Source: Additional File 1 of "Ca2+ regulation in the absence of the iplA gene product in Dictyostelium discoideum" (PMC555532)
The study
The authors compare wild type Dictyostelium amoebae with a mutant in which iplA, a gene similar to the IP3 receptors of higher eukaryotes, is disrupted. They examine calcium fluxes, cell movement, chemotaxis and development, and test how changing the calcium supply affects each strain.

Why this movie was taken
It is the control recording of spontaneous movement, to be set beside films of cells treated with EGTA or CaCl2. The left panel (Wt) shows wild type strain Ax2 and the right panel (iplA-) shows the mutant. Both are labelled "control": cells in plain H5-buffer (5 mM Hepes, 5 mM KCl, pH 7.0), with no cAMP capillary and no added EGTA or CaCl2. The images are greyscale light microscopy; no fluorescent marker is mentioned. Cells were filmed at t5, 5 h after induction of development, with one image every 15 s for 20 min (81 frames). Scale bar 20 µm in each panel.

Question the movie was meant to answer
How do unstimulated wild type and iplA- cells look, extend pseudopods and move in plain buffer?

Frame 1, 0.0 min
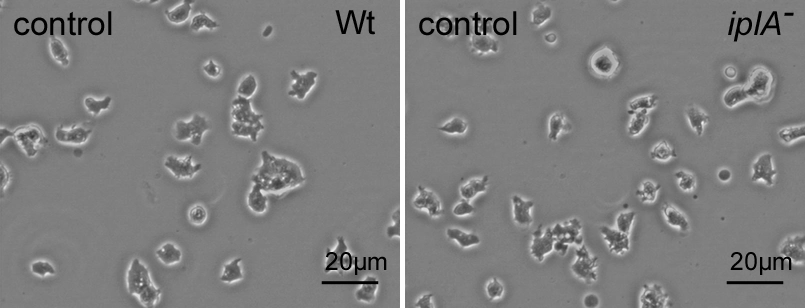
These are starving Dictyostelium amoebae, 5 h into development, when cells in other studies have become aggregation-competent, carrying cAMP receptors and cell-cell adhesion proteins. Even without a cAMP gradient, such a cell normally crawls: Arp2/3-driven actin assembly pushes out pseudopods, while myosin II retracts the rear and restrains extra protrusions. Ca2+ enters across the plasma membrane and is released from stores, including acidic compartments and the contractile vacuole, which also expels water in dilute buffer. IplA, the IP3-receptor-like protein, is needed for the Ca2+ rise that cAMP evokes. Here, with no added stimulus or Ca2+, the question is whether its loss already changes basal shape and motility.

Both strains contain attached, irregular cells bearing short, pointed or blunt projections on several sides, so many have no obvious single front. A few cells in each are elongated, and others are rounded, perhaps weakly attached or resting. Some touch in pairs or small clumps, which fits developmental adhesion but could be chance contact; one large, spread wild-type body may be a multinucleate cell or several cells pressed together. The iplA- cells can clearly form protrusions, including the multi-pointed cells in the close-up. Whether either strain turns protrusions into travel cannot be judged from one frame.

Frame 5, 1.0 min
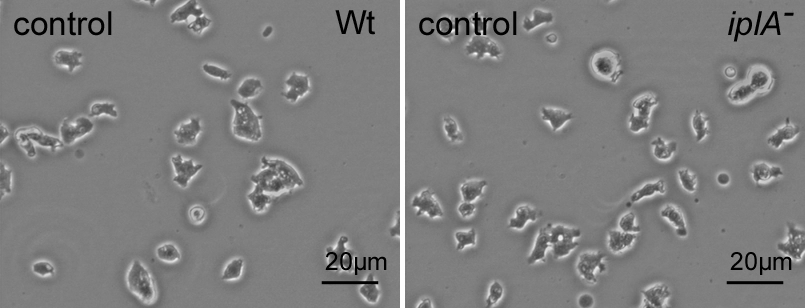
Cells of both strains are remodelling their cortex within 15–30 s, but most gain little ground. This is what unguided actin bursts would produce when several protrusions compete and none stays dominant. Among the *iplA⁻* cells, one compact, spiky cell sends out protrusions at opposite ends and stretches into a bar while its middle stays put. A multi-pointed neighbour rounds up and keeps one main projection, and an elongated cell pushes out a blunt pseudopod, partly withdraws it, then extends again at the same end. So the mutant can extend, retract and repolarise without IplA, presumably with basal Ca²⁺ signalling from other routes sufficing.

Wild-type cells do the same: a small rounded cell elongates, and a large lobed cell smooths into a spindle. A few shift by roughly half a cell length. Three wild-type cells come nearly end to end, perhaps through adhesion or local cAMP, though chance contact is possible. One minute is too short to compare the strains' speeds.

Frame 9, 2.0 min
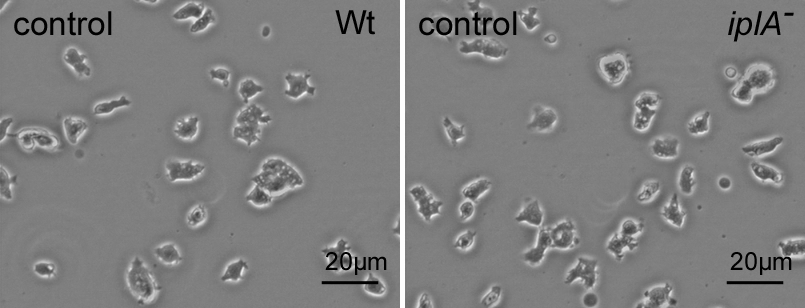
Cells of both strains keep reshaping without settling on a lasting front, so protrusive activity still yields little net travel. Among *iplA⁻* cells, a crescent-shaped cell fills the gap between its two horns and becomes a broad, blunt sheet, as if separate actin-driven protrusions had merged. The elongated cell below it draws in and shortens, while a spiky neighbour contracts, then extends a projection from one end. Pale, round compartments appear in both contracting cells around 1.8 min, and the neighbour's has gone by 2.0 min. They may be contractile vacuoles filling and expelling water in this dilute buffer, though macropinosomes are possible.

Attachment changes too: a rounded wild-type cell becomes irregular and elongated, and a rounded *iplA⁻* cell flattens into an angular shape, both probably spreading. Gaps open within the wild-type trio as its outermost cell elongates away, weakening the case for stable adhesion. No clear strain difference has emerged.

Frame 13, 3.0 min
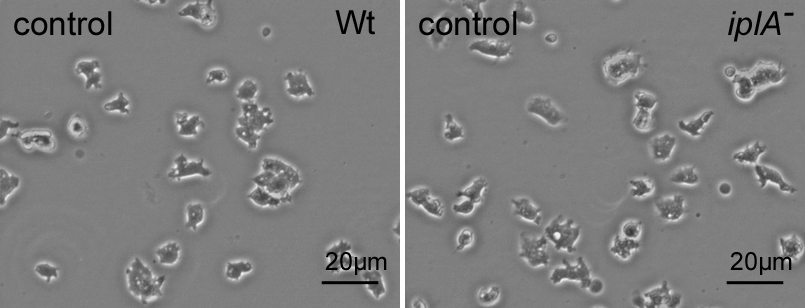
Cells in both strains still switch between contraction and protrusion, and some now gain an axis. An *iplA⁻* cell that had been rounded, then angular, draws out into a smooth bar by 3.0 min, so the mutant can build a single long axis without a cue or IplA. Nearby, a small elongated mutant cell rounds up by 2.5 min, then pushes projections from one side. This order fits cortical contraction followed by local actin assembly. Two haloed mutant cells flatten or elongate, probably gaining adhesion.

Wild-type cells also go both ways: one angular cell rounds up and stays round, a rod shortens into a triangle, and another becomes lobed as it advances about 6 µm, roughly half a cell length. A curved boundary now divides the large wild-type body, favouring cells pressed together.

A clear compartment in one clustered mutant cell becomes rounder and brighter without emptying. It may be a filling contractile vacuole, but its persistence also allows a macropinosome.

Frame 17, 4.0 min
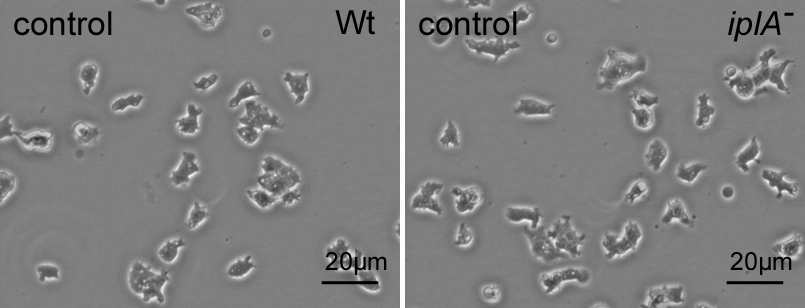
Contact, water handling and protrusion keep changing in the *iplA⁻* cells, again without steady travel. A rounded mutant cell beside a ragged partner loses its dark, domed look and flattens, until the two form one curved outline by 4.0 min. It has probably gained substrate adhesion, and contact is clear but fusion is not shown. A broad neighbour spreads, then contracts into a three-pointed shape, as expected when cortical tension pulls in the margins between anchored projections.

The bright compartment noted earlier shrinks from about 3.2 min and is gone by 3.8–4.0 min. Emptying fits a contractile vacuole, but such gradual loss also suits a shrinking macropinosome. Another mutant cell shows a clear, rounded region at its edge at 3.2–3.5 min that then fades, either a bleb refilling with cytoplasm or a vacuole.

Wild-type cells behave similarly: one swings its long axis by roughly a right angle, a small angular cell elongates and advances about half a cell length, and a rounded one becomes irregular.

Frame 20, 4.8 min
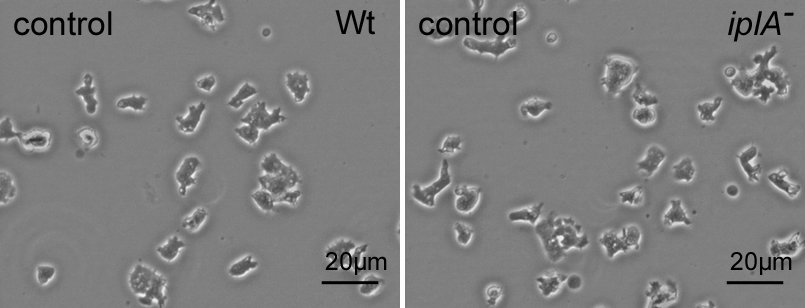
Water handling in the *iplA⁻* cells now shows something closer to a cycle. The small cell beside the open area holds a large, clear compartment at 4.0 min, shrinks it to small bright spots by 4.5 min as its outline turns spiky, and has a clear compartment again at 4.8 min. Shrinking and refilling at one end of the cell favours a contractile vacuole over a macropinosome, so IplA is probably not required for discharge.

Below the large cluster, a mutant cell that had stretched along and partly over a smooth, dark sphere contracts away from it by 4.5 min. The sphere puts out no protrusions and is probably a dead cell or debris, so this was passing contact, and the cell's retraction shows it can pull in an extended end without IplA. Another mutant cell stretches into a long, bent bar, while a nearby triangular one rounds up.

Wild-type cells remain equally changeable: a small rod rounds up, a triangular cell becomes a bar, and a rounded cell with a short tail becomes narrow and lobed as it crawls on, now about 19 µm from its starting place. Most others in both strains stay near theirs.

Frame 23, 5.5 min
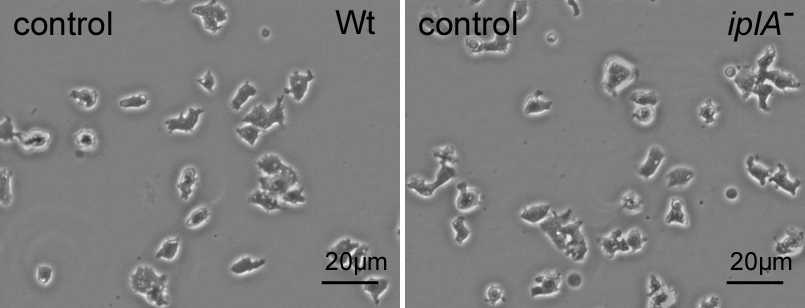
Contraction and protrusion now follow each other within single *iplA⁻* cells. One irregular mutant cell draws out into a wedge with a narrow tail by 5.2 min, then pulls the tail in and becomes a short bar by 5.5 min. This looks like rear detachment and retraction, probably powered by myosin II, so the mutant can shorten its rear without IplA. Its neighbour loses its spikes and flattens into a smooth oval, while another cell withdraws its single arm and rounds into a spiky ball.

A crescent-shaped mutant cell fills in its concave side and extends until it meets the next cell by 5.2 min. They remain joined at 5.5 min, which may be adhesion, but 15 s of contact cannot exclude chance. A clustered mutant cell also sends out a long projection.

Among wild-type cells, a cross-shaped one contracts, a bar becomes broad and multi-lobed, and a clustered cell extends toward its neighbour. Both strains still reshape more than they travel.

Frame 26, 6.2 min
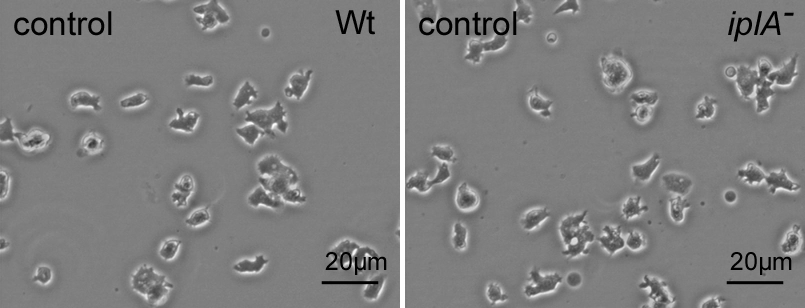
Contacts among the *iplA⁻* cells are proving short-lived, as contraction pulls neighbours apart. The large mutant body shortens and becomes compact, and the elongated cell at its end is clearly separate by 6.0 min. Nearby, a lobed cell reaches toward this body with a long projection at 5.8–6.0 min, then withdraws it while a gap opens to its round partner. Chance contact or weak adhesion therefore fits better than a stable junction in these cases.

One mutant bar bends as a blunt pseudopod grows sideways from one end, then becomes a wedge with a broad front and narrow rear. Probably new actin assembly sets the front while the rear contracts, so IplA is not needed to form this basal polarity. A rounded neighbour instead sends out several arms and contracts again into a spiky ball.

The large body's brightest compartment persists without emptying, so it need not be a contractile vacuole.

Wild-type cells behave similarly: a hooked cell straightens, a triangular one becomes a bar, and a lobed one contracts.

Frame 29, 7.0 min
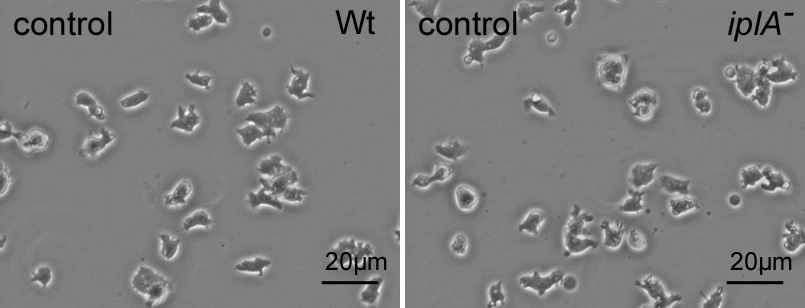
The *iplA⁻* cells are redirecting their axes by starting new protrusions while drawing in old ones. A narrow mutant cell pushes a blunt pseudopod from its side at 6.5 min, becomes triangular, and lies roughly at right angles to its old axis by 7.0 min; local actin assembly probably set the new direction as the old end shortened. The spiky ball seen earlier sends out a knob that broadens until the cell has two lobes with a waist. Cytoplasm flowing into the pseudopod is likelier than division, since no separation is visible. A clustered mutant cell thins its long projection to a point, then withdraws it by 7.0 min, consistent with release of an anchored tip and cortical contraction.

Contacts also shift: one mutant cell shortens and curls a hooked projection beneath its partner while still touching it, and the former wedge broadens and meets its neighbour.

In wild type, a rounded cell elongates and becomes lobed, while a two-lobed body becomes oval. Neither strain gains much ground.

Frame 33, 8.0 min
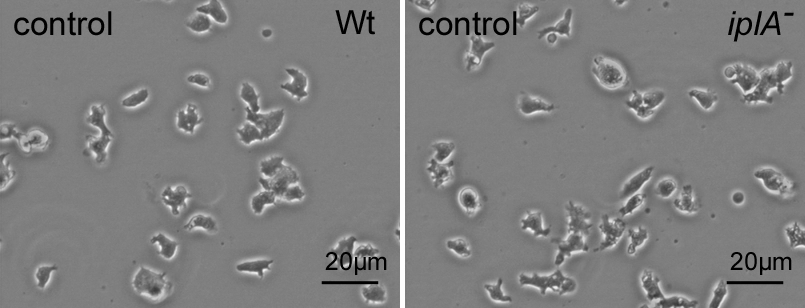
Two *iplA⁻* cells that were clearly separate until they met at about 5.2 min now come to share one outline. The ragged partner smooths by 7.2 min, shrinks to a small round body on a narrow neck by 7.5 min, and is only a knob on the other by 7.8 min. Their joint footprint falls from about 140 µm² at 7.0 min to under 100 µm² at 8.0, close to that of one cell. Probably one cell crawls over or under the other and both contract; fusion or engulfment cannot be excluded without a membrane or nuclear marker.

The two-lobed mutant cell loses its waist by 7.2 min, then becomes a wedge with a tapered end by 8.0 min, which argues further against division. A rounded neighbour spreads a broad, thin pseudopod as its clear, circular compartment fades, possibly a vacuole emptying. The former wedge narrows into a spindle and lies nearly end to end with its elongating neighbour, by adhesion, local cAMP or chance.

Wild-type cells also make contact: one extends to the cell beside it by 7.2 min and stays joined, and another reaches the clustered body below it. Most cells in both strains still hold their ground.

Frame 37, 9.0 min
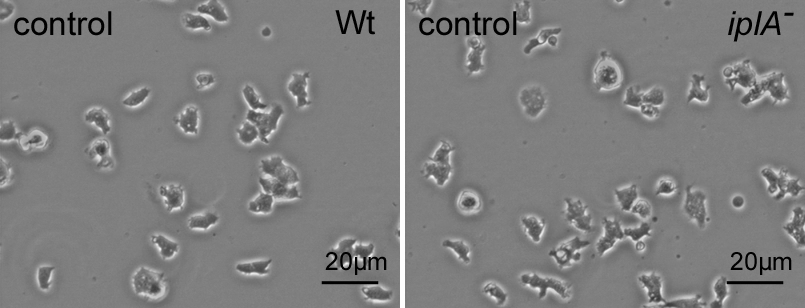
Two *iplA⁻* cells spread into broad, thin sheets, so loss of IplA does not prevent spreading over the substrate. One first sends up a horn, then fills its concave side between 8.5 and 9.0 min, leaving a flat body drawn to points at both ends. The other, previously a tapered wedge, draws in its tail and flattens as its halo weakens. Actin-driven margins probably spread in both while adhesion holds them down.

Another mutant wedge contracts into a spiky ball by 8.8 min, then sends an arm roughly at right angles to its old axis. That order again suggests old polarity is lost before a new protrusion forms.

Contacts also loosen: two clustered mutant cells part, and the lower shows a large clear compartment. The wild-type pair I described as staying joined thins at its junction by 8.5 min and lies nearly or fully apart at 9.0, so that contact was temporary. A wild-type crescent fills its hollow, and a small rod rounds up.

Some cells do gain ground. The upper cell of that wild-type pair now lies about 28 µm from its place at 0 min, and a thin mutant cell that has crawled in at the edge of the field shifts by about 9 µm within this minute.

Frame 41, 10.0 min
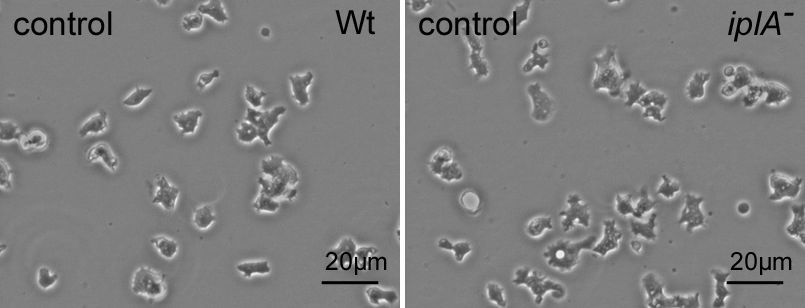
Adhesion shifts in opposite directions among the *iplA⁻* cells. The large haloed cell loses its domed look from 9.5 min and becomes a flat, multi-pointed body close to its neighbour; it has probably gripped the substrate and let actin push out its margins. The isolated round cell instead loses its dark centre and is a pale disc by 10.0 min. It may be lifting out of focus, though swelling, a very large vacuole or lysis is possible. A rounded partner in the cluster flattens and grows spikes.

Clear compartments behave differently too. In the broad, flat mutant cell, one is small and bright at 9.8 min but only a faint patch at 10.0, which allows vacuole discharge or a change of focus. In the cell that extends an arm toward its neighbour, a larger one turns very bright but does not empty, so it could be a macropinosome.

In wild type, the rounded cell of the former pair becomes a bent bar clear of its neighbour, a rod rounds up, and a small round cell becomes a spindle. The thin mutant cell keeps travelling: it squeezes past a small round body, nudges it aside, and lies about 15 µm from where it was at 8.0 min. Most other cells stay near their places.

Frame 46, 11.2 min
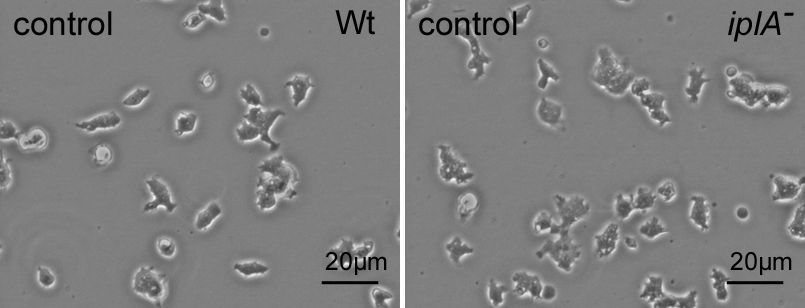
The *iplA⁻* cells couple spreading to water handling here. The cell with the very bright compartment withdraws its arm and spreads into a thin sheet by 10.5 min, while the compartment shrinks and is gone by 11.0 min. I said that compartment did not empty; its abrupt final loss now makes contractile-vacuole discharge plausible, though exocytosis of a macropinosome could look similar. The multi-pointed cell above also flattens, probably by actin-driven spreading at its margins, and the two sheets touch by 11.0 min. Overlap is possible and fusion is not shown.

The isolated pale disc regains dark internal contents from 10.5 min, and by 11.2 these lie to one side of a clear region, which argues against lysis and would suit a very large vacuole. Two wild-type cells round up and become pale inside too, so this state is not specific to the mutant. Elsewhere, a spiky mutant cell pulls away from its small round partner, and a pointed one rounds up.

In wild type, one cell stretches into a long bar, advancing its front by roughly a cell length, and a rounded one elongates. The slender mutant cell crawls clear of the round body it had passed. Most others stay near their places.

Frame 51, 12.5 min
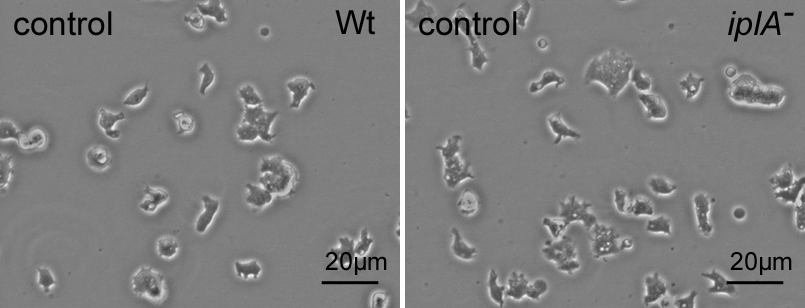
Single *iplA⁻* cells rebuild their polarity here, even without a guiding cue. The flat, isolated mutant cell sends a thin projection from one edge by 11.8 min, adds a second beside it at 12.0, and narrows into a compact body with two diverging arms. New actin assembly probably started the second arm while cortical contraction drew in the flat margin. The two-lobed cell near the large mutant body instead loses its waist and shortens into a smooth, blunt wedge, while that large body spreads into a broad fan.

The two mutant sheets that touched separate by 11.8 min, and the upper contracts into a many-pointed star, further weakening the case for fusion. The single outline formed when two mutant cells met earlier also resolves into two parts between 12.0 and 12.5 min. That favours overlap over fusion, although the lower part touches another cell, so its identity is uncertain. A small haloed cell flattens and elongates, probably gaining grip.

In wild type, a pale, round cell becomes a spindle by 12.0 min, so that state is reversible. The long bar draws in one end and becomes multi-pointed, while two irregular cells round up. Most cells keep no lasting front.

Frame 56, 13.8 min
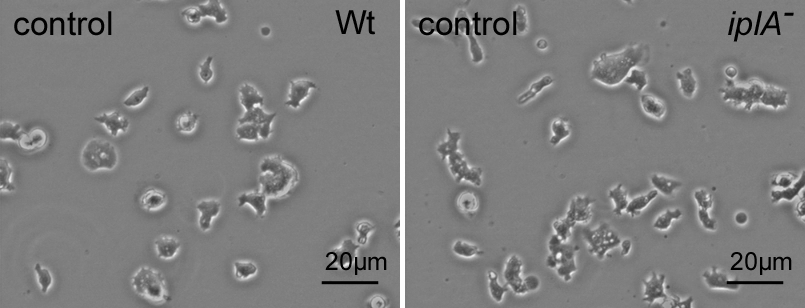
Protrusions in the *iplA⁻* cells keep competing until one takes over, so mutant polarity can still be resolved from within. The two-armed cell raises several small spikes at about 13.0–13.2 min, then contracts to a compact body with one short projection by 13.8. A rounded mutant cell instead pushes a pseudopod from the side away from its partner, draws out into a spindle and reaches the next cell by 13.5 min. Its growth toward that cell could reflect local cAMP or chance, and the contact is already marginal at 13.8. A bar develops a waist from 13.2 min and looks two-lobed; an earlier waist like this reversed, so division is not shown. The large fan contracts into a smoother, elongated body.

In wild type, the pale, rounded cell spreads into a broad, thin disc from 12.8 to 13.5 min, probably by gaining adhesion as actin advances around its whole margin. Its neighbour rounds up, then becomes star-shaped, while another cell rounds up and stays round. Most cells of both strains remain near their places, but the slender mutant traveller is now a straight bar and has moved on several micrometres.

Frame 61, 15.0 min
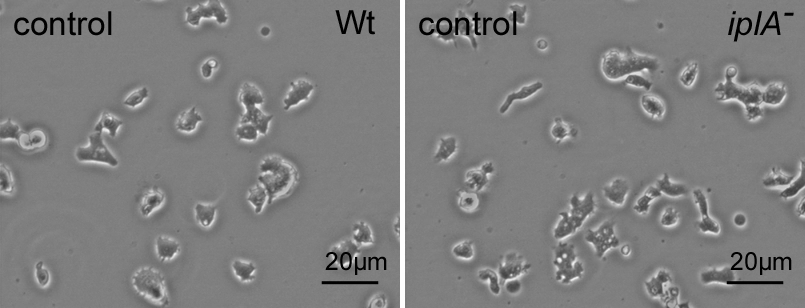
The *iplA⁻* cells convert broad or lobed shapes into new axes and again break contacts as they reshape. A pair resolves into two cells by 14.2 min: the upper contracts into a compact, pointed body, while the lower rounds up beside the pale round cell and carries a spiky knob at 15.0. A waisted mutant cell draws out into one continuous body with a narrow arm and a broad end, so division is again not supported. The large fan tapers at one end by 14.5 min and then shortens toward its rounded end, as cortical contraction would do. The cell beneath it loses its spikes and stretches out.

A star-shaped mutant cell leaves its partner and spreads into a flatter sheet, while that partner stays in contact with the next cell, which may be adhesion or chance.

The wild-type disc loses its even margin, draws into a three-cornered body and touches its neighbour by about 14.5 min. Probably a few protrusions now dominate while the margins between them contract.

One mutant cell shows what a stable axis does: the slender bar keeps advancing along its length and now lies nearly 30 µm from where it was at 8.0 min. IplA is therefore not needed for persistent uncued crawling, which most cells here do not show.

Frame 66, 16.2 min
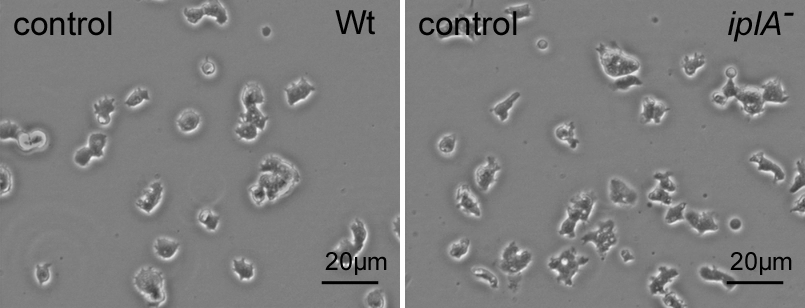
The *iplA⁻* cells show rear-like retraction coupled to spreading at the opposite end. The formerly waisted cell draws in its narrow arm steadily, leaving a thin stub by 16.0 min, while its broad end flattens and widens. Cortical contraction probably moves cytoplasm into the expanding end, and IplA is not needed for this. The long, travelling mutant bar likewise shortens into a club, its broad end leading as it moves on.

In a touching mutant pair, one cell opens a large, clear interior from 15.2 min that has gone by 16.0, as the cell becomes compact and granular. Rapid loss fits contractile-vacuole discharge, but a transient thinning of the cell is possible. The pale, round mutant cell regains dark contents and elongates by 16.0, so this state is reversible here as in wild type. Another mutant cell stretches into a bar clear of its neighbour.

The smooth, dark sphere pressed against a granular mutant cell collapses to faint residue between 16.0 and 16.2 min. It probably burst, as a dying cell would, and the residue left in place argues against engulfment.

The wild-type three-cornered cell contracts into two lobes and parts from its neighbour by about 16.0, so that contact was also temporary. Another wild-type cell rounds up. Apart from the club-shaped mutant, few cells travel.

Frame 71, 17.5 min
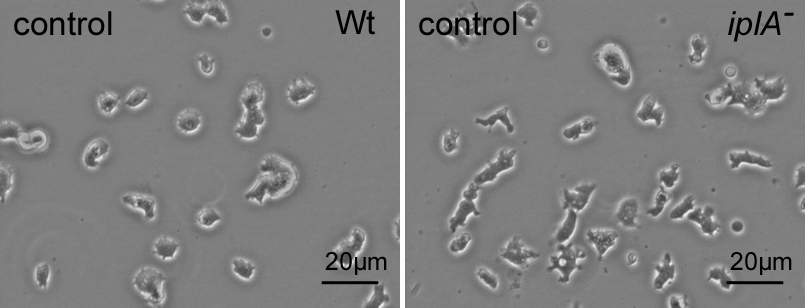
End-to-end contact between *iplA⁻* cells is clearest here. Two elongating mutant cells close the gap between them by about 16.8 min and draw out along a shared axis, with a smaller cell close to the far end by 17.5. The lower partner also narrows at a waist, setting off a small round lobe next to the junction by 17.2. Developmental adhesion or local cAMP could align the cells as in an early stream, but earlier contacts here were brief and no procession is visible, so chance remains possible.

Other mutant cells rebuild their axes. The club-shaped cell forks at 16.5 min and becomes a bent, multi-armed body, so its single axis did not last, yet it now lies about 40 µm from its place at 8.0 min. That is roughly 4 µm per minute, so its steering changes while its travel persists. In other *Dictyostelium* cells in buffer, splitting an existing pseudopod likewise keeps the path fairly straight [PMC2729408]. A compact, spiky cell extends an arm, then becomes a bar with a ring-like compartment at one end. In a touching pair, the lower cell stretches and pulls nearly clear. The large, haloed body rounds up as its neighbour draws close beneath it, probably through cortical contraction.

In wild type, the two-lobed cell condenses into an oval, while another turns its long axis by roughly a right angle. Most cells travel little.

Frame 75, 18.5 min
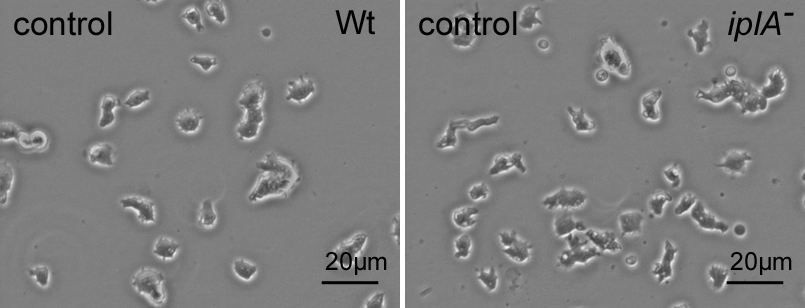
The *iplA⁻* chain breaks up: gaps separate its cells by about 18.0 min, and by 18.5 they have shortened into compact or irregular bodies. This weakens my suggestion of an early stream; weak adhesion or chance contact fits better, with cortical contraction probably pulling the junctions apart. The small lobe of the lower partner comes away as a separate body. It could be a small cell that had been overlapped or a piece pinched off by traction, and without a nuclear marker division is not shown.

The spindle-shaped mutant cell likewise leaves its upper neighbour by 18.0 and rounds up, while that neighbour flattens into a broad sheet. Below, the rounded cell, the star-shaped cell and the granular triangular cell crowd together, but fusion is not shown. The star's bright compartment shrinks without disappearing, so discharge is not established. A small round body appears beside the large haloed one by 17.8 min, either expelled from it or settling from the medium.

The multi-armed mutant cell thins and withdraws one arm by 18.2, then extends from its opposite end to meet a small neighbour, ending its long solitary crawl in contact. Another loses its ring-like compartment as its axis swings by roughly a right angle, and a bar contracts into a star.

In wild type, two touching cells part by 18.0 and a rounded cell elongates into two lobes.

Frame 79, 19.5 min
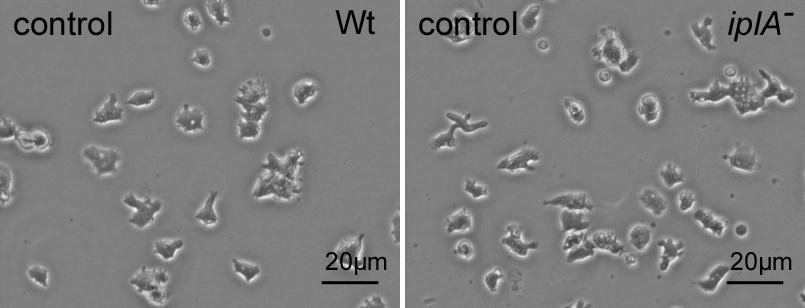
The *iplA⁻* cells keep switching between gripping and contracting, with nothing fixing their direction. A flat, square-cornered mutant cell draws in its corners and is a smooth disc by 19.0 min, probably because cortical tension overcomes its anchored tips. Its neighbour withdraws a hooked projection and spreads into a thin, granular oval by 19.5. The next cell loses a bright compartment by 18.8, then becomes many-pointed, which suits vacuole discharge without IplA, though a change of focus is possible. Two other mutant cells round up instead, each with a clear, ring-like compartment by 19.5. The former traveller and the small neighbour it met stay in contact, each sending out arms, so together they look like one forked body. Another touching pair parts as its longer cell shortens, again favouring weak contact.

Wild-type cells do likewise: a rounded one flattens into a lobed sheet and a bent bar grows a third arm. The large wild-type body loses its smooth crescent margin and becomes ragged and lumpy, which fits several cells pressed together but does not exclude one multinucleate cell. Most cells stay near their places.

